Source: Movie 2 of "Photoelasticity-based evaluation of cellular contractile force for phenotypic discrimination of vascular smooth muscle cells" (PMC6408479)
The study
The authors culture smooth muscle cells from porcine aorta and test whether a label-free optical measurement, retardation (the lag between two light rays travelling at different speeds through a material, in nm), can be used to assess contractile force and phenotype in living cells.

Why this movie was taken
It is one of three time-lapses of single cells given control medium, a drug that promotes contraction, or one that inhibits it. This one is the cell given 10 nM calyculin A, used to induce actomyosin contraction. The cell is on a fibronectin-coated glass-bottom dish, cultured 60-72 h before treatment. One panel, no fluorescent marker: colour codes retardation from a birefringence microscope, with background subtracted. No colour key is in the frames; dark blue appears to be low, through cyan and yellow to red and white for high. Six frames, 10 min apart, 0 to 50 min after treatment; the red bar at top left fills with time. The white scale bar is unlabelled (probably 30 µm, as in the matching figure).

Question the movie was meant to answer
Do the level and distribution of retardation in the cell, and the cell's shape or area, change over 50 min of calyculin A, and if so where and when?

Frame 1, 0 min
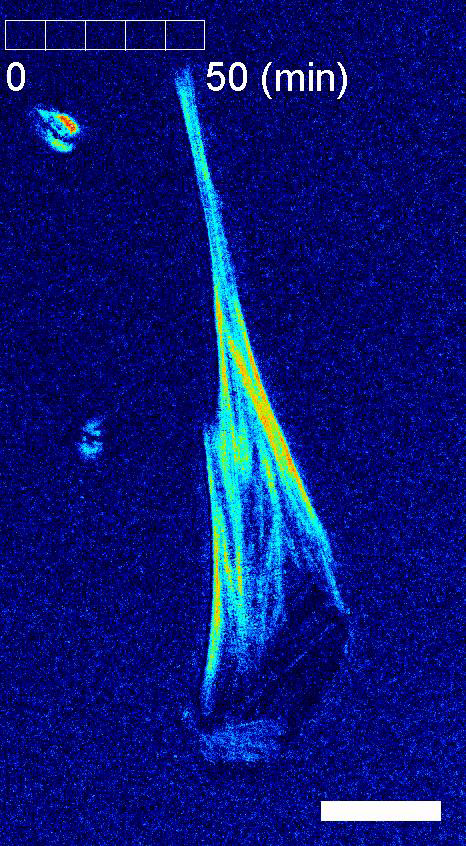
This is a vascular smooth muscle cell, whose job in the artery wall is to generate tension through actin and myosin II. In culture, these proteins assemble into stress fibres anchored to the fibronectin at focal adhesions. Aligned filaments are birefringent, so retardation mainly reports how much ordered, parallel material the light crosses; it is related to tension but does not measure force directly. Myosin pulls when its regulatory light chain is phosphorylated by kinases and relaxes when myosin phosphatase removes the phosphate. Calyculin A blocks PP1 and PP2A, including the phosphatase's catalytic subunit, so phosphorylation should build up and contraction rise. The experiment asks whether retardation follows.

At 0 min the cell is spread and strongly polarised, with a long, narrow process at one end and a broad fan at the other. Its stress fibres run along the long axis, converging into the process and splaying into the fan. Retardation peaks in thick bundles along the two lateral edges, which probably carry much of the resting tension. The broad end has only faint filaments and partly reads below background, so it is probably a thin lamella, though fibres at another angle could also lower the background-subtracted signal. The cell therefore already has an organised contractile apparatus before any visible drug response.

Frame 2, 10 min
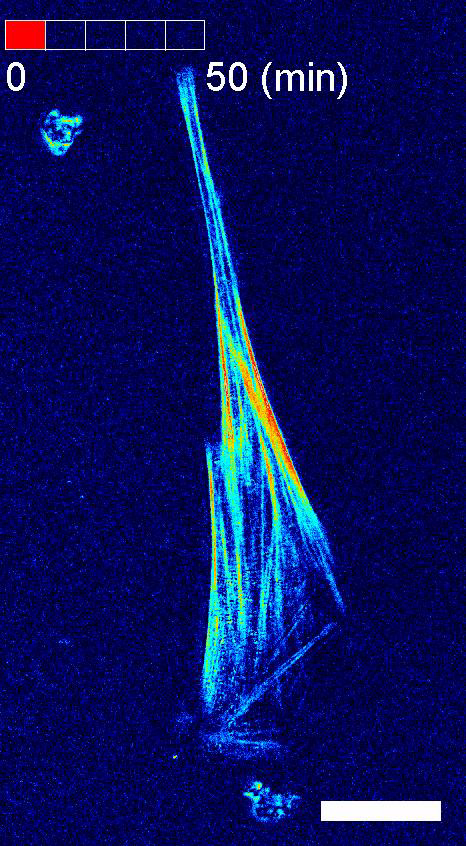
The contractile apparatus is becoming more strongly ordered along its edges while most anchors hold, as expected if blocked phosphatase lets phosphorylated myosin accumulate and pull nearly isometrically. Peak retardation climbs in the bundles of both flanks together, by a similar amount on the oblique side and on the opposite side where the cell narrows, so the load is probably shared from the start. The rise is not uniform: the long process shows no clear gain. Its tip, the oblique cable and the fan corners stay almost in place, but one side bundle on the opposite flank has already slid its upper end about 4 µm toward the fan (if the bar is 30 µm), perhaps because that anchor yielded.

The fan changes most. A faint oblique fibre already there at 0 min is now a distinct bundle spanning two corners of the fan, and the diffuse patch at the broad end has narrowed into strands. Myosin is probably gathering loose actin into bundles. The thin lamella beyond the oblique bundle no longer reads below its surroundings, but the whole background is now close to the bottom of the scale, so this does not show that the lamella has retracted.

Sharper fibres and a quieter background suggest focus or acquisition changed too, so part of the gain may be optical.

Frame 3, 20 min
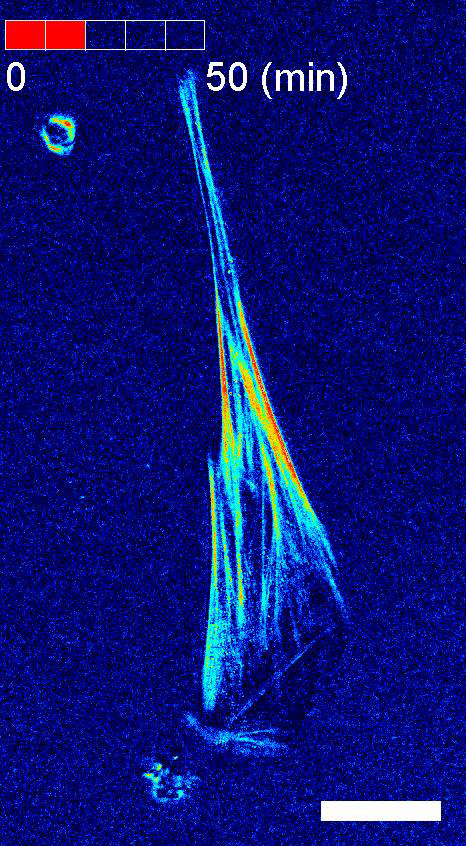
The cell is still pulling almost isometrically, but its ordering is now concentrated in the edge bundles rather than rising everywhere. Both flanks keep the high peak retardation they gained, and the oblique bundle resolves into a strong outer cable with weaker strands inside. Elsewhere the signal falls: the long process loses about a third of its retardation and the fan about a quarter compared with 10 min, and the whole-cell total is slightly below that at 0 min. Actin may be drawn out of weaker fibres into the loaded cables, or those fibres may be losing filaments. The flanks have narrower, higher peaks without more retardation summed across each bundle than at 0 min, which fits tighter packing; sharper focus could give the same look, so this frame alone does not show that tension has risen further.

The process tip and fan corners barely move, so most adhesions are holding. The exception is the side bundle on the opposite flank, whose upper end slips about another 3 µm toward the fan. The oblique fibre across the fan is thinner and fainter than at 10 min, so it is probably losing filaments or tilting out of focus, while the transverse strands at the broad end persist. A below-background area extends beyond this fibre, suggesting that the thin lamella is still spread there.

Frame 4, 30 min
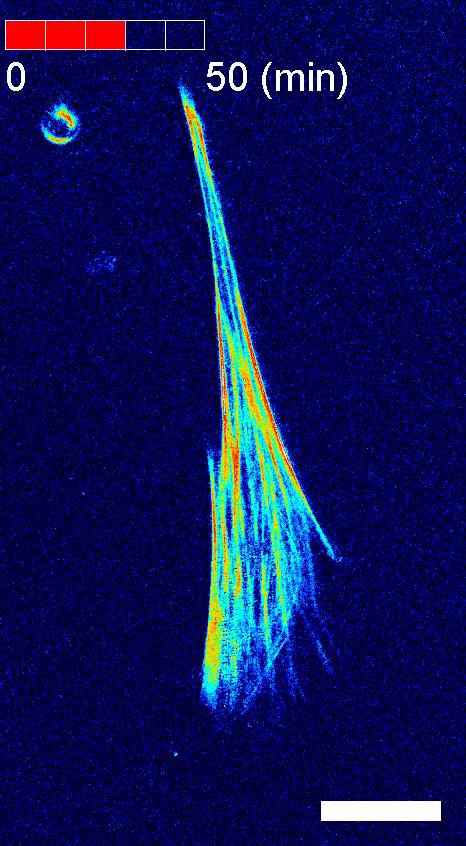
The cell has gone from nearly isometric pulling to visible shortening, as expected if myosin tension now exceeds what some adhesions can hold. The broad end gives way most: its transverse strands are gone, the oblique cable's long tail has shortened to a straight, pointed end (by roughly 15 µm if the bar is 30 µm), and the oblique fibre survives only as a short piece against the fan. The thin lamella has probably retracted with them. Its below-background signal is also absent, but the background is again too close to the bottom of the scale for that to count; the loss of the strands is firmer, because they were visible against an equally dark background at 10 min. The process tip has drawn in by about 3-4 µm, while the corner under the opposite flank's bundle still holds. Faint streaks beyond the new edge may be retraction fibres.

Retardation jumps across the cell, to about 60% above the 20 min total and still some 30% above the 10 min frame with its matching background. The rise is strongest in the fan, where near-parallel fibres that stopped short of the broad end at 20 min now reach almost to the new edge, and it appears for the first time clearly at the process tip. Because the jump coincides with shortening, the gathering of actin and thickening of the cell probably contribute by lengthening the ordered light path, so higher retardation need not mean proportionally higher force.

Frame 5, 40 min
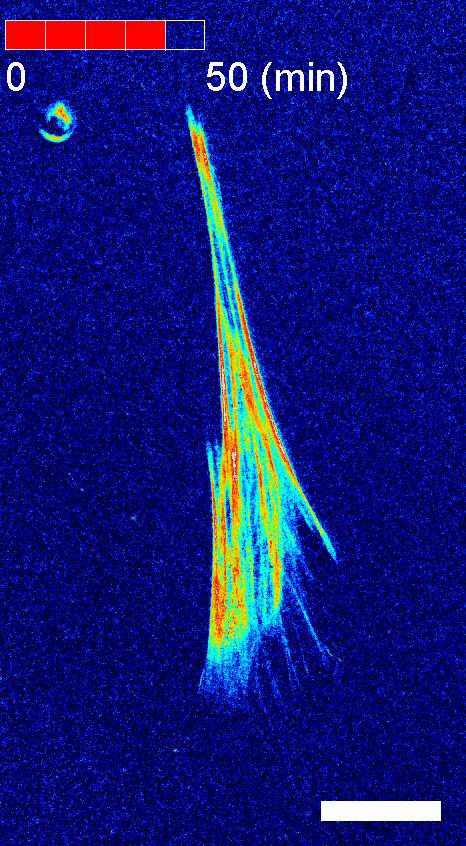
The cell keeps shortening from both ends, as expected if myosin tension is still outpacing its anchors. The process tip has drawn in by about 5 µm if the bar is 30 µm, faster than in the previous interval. At the broad end, the dense fibres under the opposite flank, whose corner held until now, have pulled back by roughly 7 µm. They leave a faint, streaky fringe reaching almost to the old edge, so the actin bundles have probably withdrawn while thin strands stay attached. Sharper streaks trailing from the fan beside it strengthen the case for retraction fibres. The background is back near its 20 min level and no below-background area returns at the broad end, which supports the loss of the thin lamella. The oblique cable's tip has not moved, so detachment remains local.

Retardation rises further in the process just behind its retracting tip and in the remaining dense part of the fan, while the last piece of the oblique fibre is gone. The cell-wide total rises by only about 5%, far less than in the previous interval. Existing fibres are therefore probably being packed into a narrower, thicker body, so much of the local gain may be compaction rather than extra tension; the background is also slightly brighter, making small increases unreliable.

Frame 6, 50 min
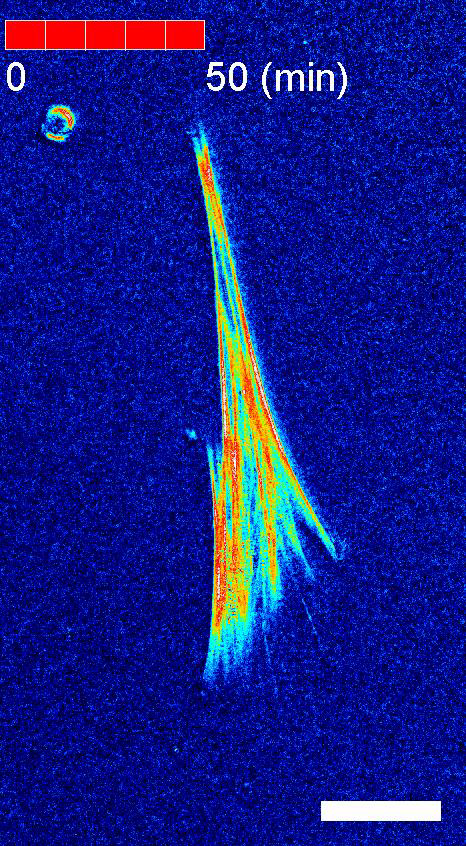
The cell is still shortening at 50 min, so its shape has not yet reached a plateau. The process tip draws in by another 5 µm or so, about as fast as before, while the dense fibres at the broad end and the fringe beyond them withdraw by about 3-4 µm, more slowly for the dense fibres than in the previous interval. Most trailing streaks have vanished, and the longest is now a fragment with no visible link to the fan. Retraction fibres have probably snapped, detached or thinned below detection. The oblique cable's tip still holds, and beside it a faint streak has become a denser pointed bundle, so actin may be gathering along a remaining anchor.

Retardation reaches near-peak values along the opposite flank inside the fan, where fibres are most crowded, and just behind the retracting process tip. Yet the cell-wide total is almost unchanged from 40 min, so the signal is being concentrated rather than added, as compaction would do. Over the whole movie, only the flank bundles show a clear gain before shortening, which fits an early tension or bundling response there; the large cell-wide rise arrives together with shortening at 30 min. Background has brightened again, so small increases remain uncertain.

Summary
This smooth muscle cell pulls on fibronectin through actin–myosin II stress fibres anchored at adhesions. Calyculin A blocks the phosphatases that switch myosin off, so phosphorylated myosin, and with it tension, should build up. At 0 min the cell is spread, with ordered bundles along both flanks and a thin lamella at the broad end. By 10 min peak retardation has risen in both flanks and a transverse fibre has sharpened, while cell length hardly changes; only a side bundle slips. At 20 min the flanks keep their gain, but the process and fan fall, leaving the cell-wide total slightly below its start. This near-isometric phase ends by 30 min: the transverse strands at the broad end are lost, the oblique cable has shortened, the process tip starts to draw in and retardation jumps across the cell. From 30 to 50 min both ends withdraw, some trailing streaks appear and are then mostly lost, and retardation concentrates in the crowded fan and the process while its total levels off. The cell ends about a fifth shorter, with contraction probably outpacing its weaker anchors.

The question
Partly answered. Retardation rises and its distribution changes: first in both flank bundles (10 min, held at 20 min), then across the fan and at the process tip (30 min), with further local gains but little change in total at 40–50 min. Length is nearly constant to 20 min, then falls at both ends, and the outline shrinks from 30 min. Thus the early change is a redistribution toward the flanks, and the main cell-wide rise, to roughly half again the starting level, coincides with shortening. The 0, 20, 30 and 50 min frames show this best. In the companion movies, the untreated cell fluctuates without a sustained rise or comparable shortening, and the Y-27632 cell loses about a third of its retardation. Both fit a myosin effect, but each condition is one cell, and the untreated cell's fluctuations make the early flank rise less secure than the late one. It remains unclear how much of the gain is tension rather than bundling or thickening, because force was not measured. Focus and background vary between frames, the colour scale is uncalibrated, and faint lamella can escape detection.

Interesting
First, the oblique cable's tip stays fixed from 30 to 50 min while neighbouring fibres withdraw. It may have reached a stronger or reinforced adhesion. The holding is clear, the cause a guess; image paxillin or vinculin with traction force microscopy.

Second, the process tip gains clear retardation only at 30 min, when it begins to retract, whereas the flanks brighten before major shortening. Tip signal may therefore reflect compaction, and early flank signal tension or bundling. I am moderately sure of the order; measure cell height and F-actin alongside retardation, with denser sampling.

Third, a transverse fibre across the fan sharpens at 10 min, fades by 20 and is gone by 40, while the long-axis fibres of the fan strengthen from 30 min. Actin may be redistributed toward the main load direction, or the fibre may lose its anchors. The loss is fairly certain, although tilt and focus could contribute; follow LifeAct with orientation-resolved birefringence and photoactivated actin.

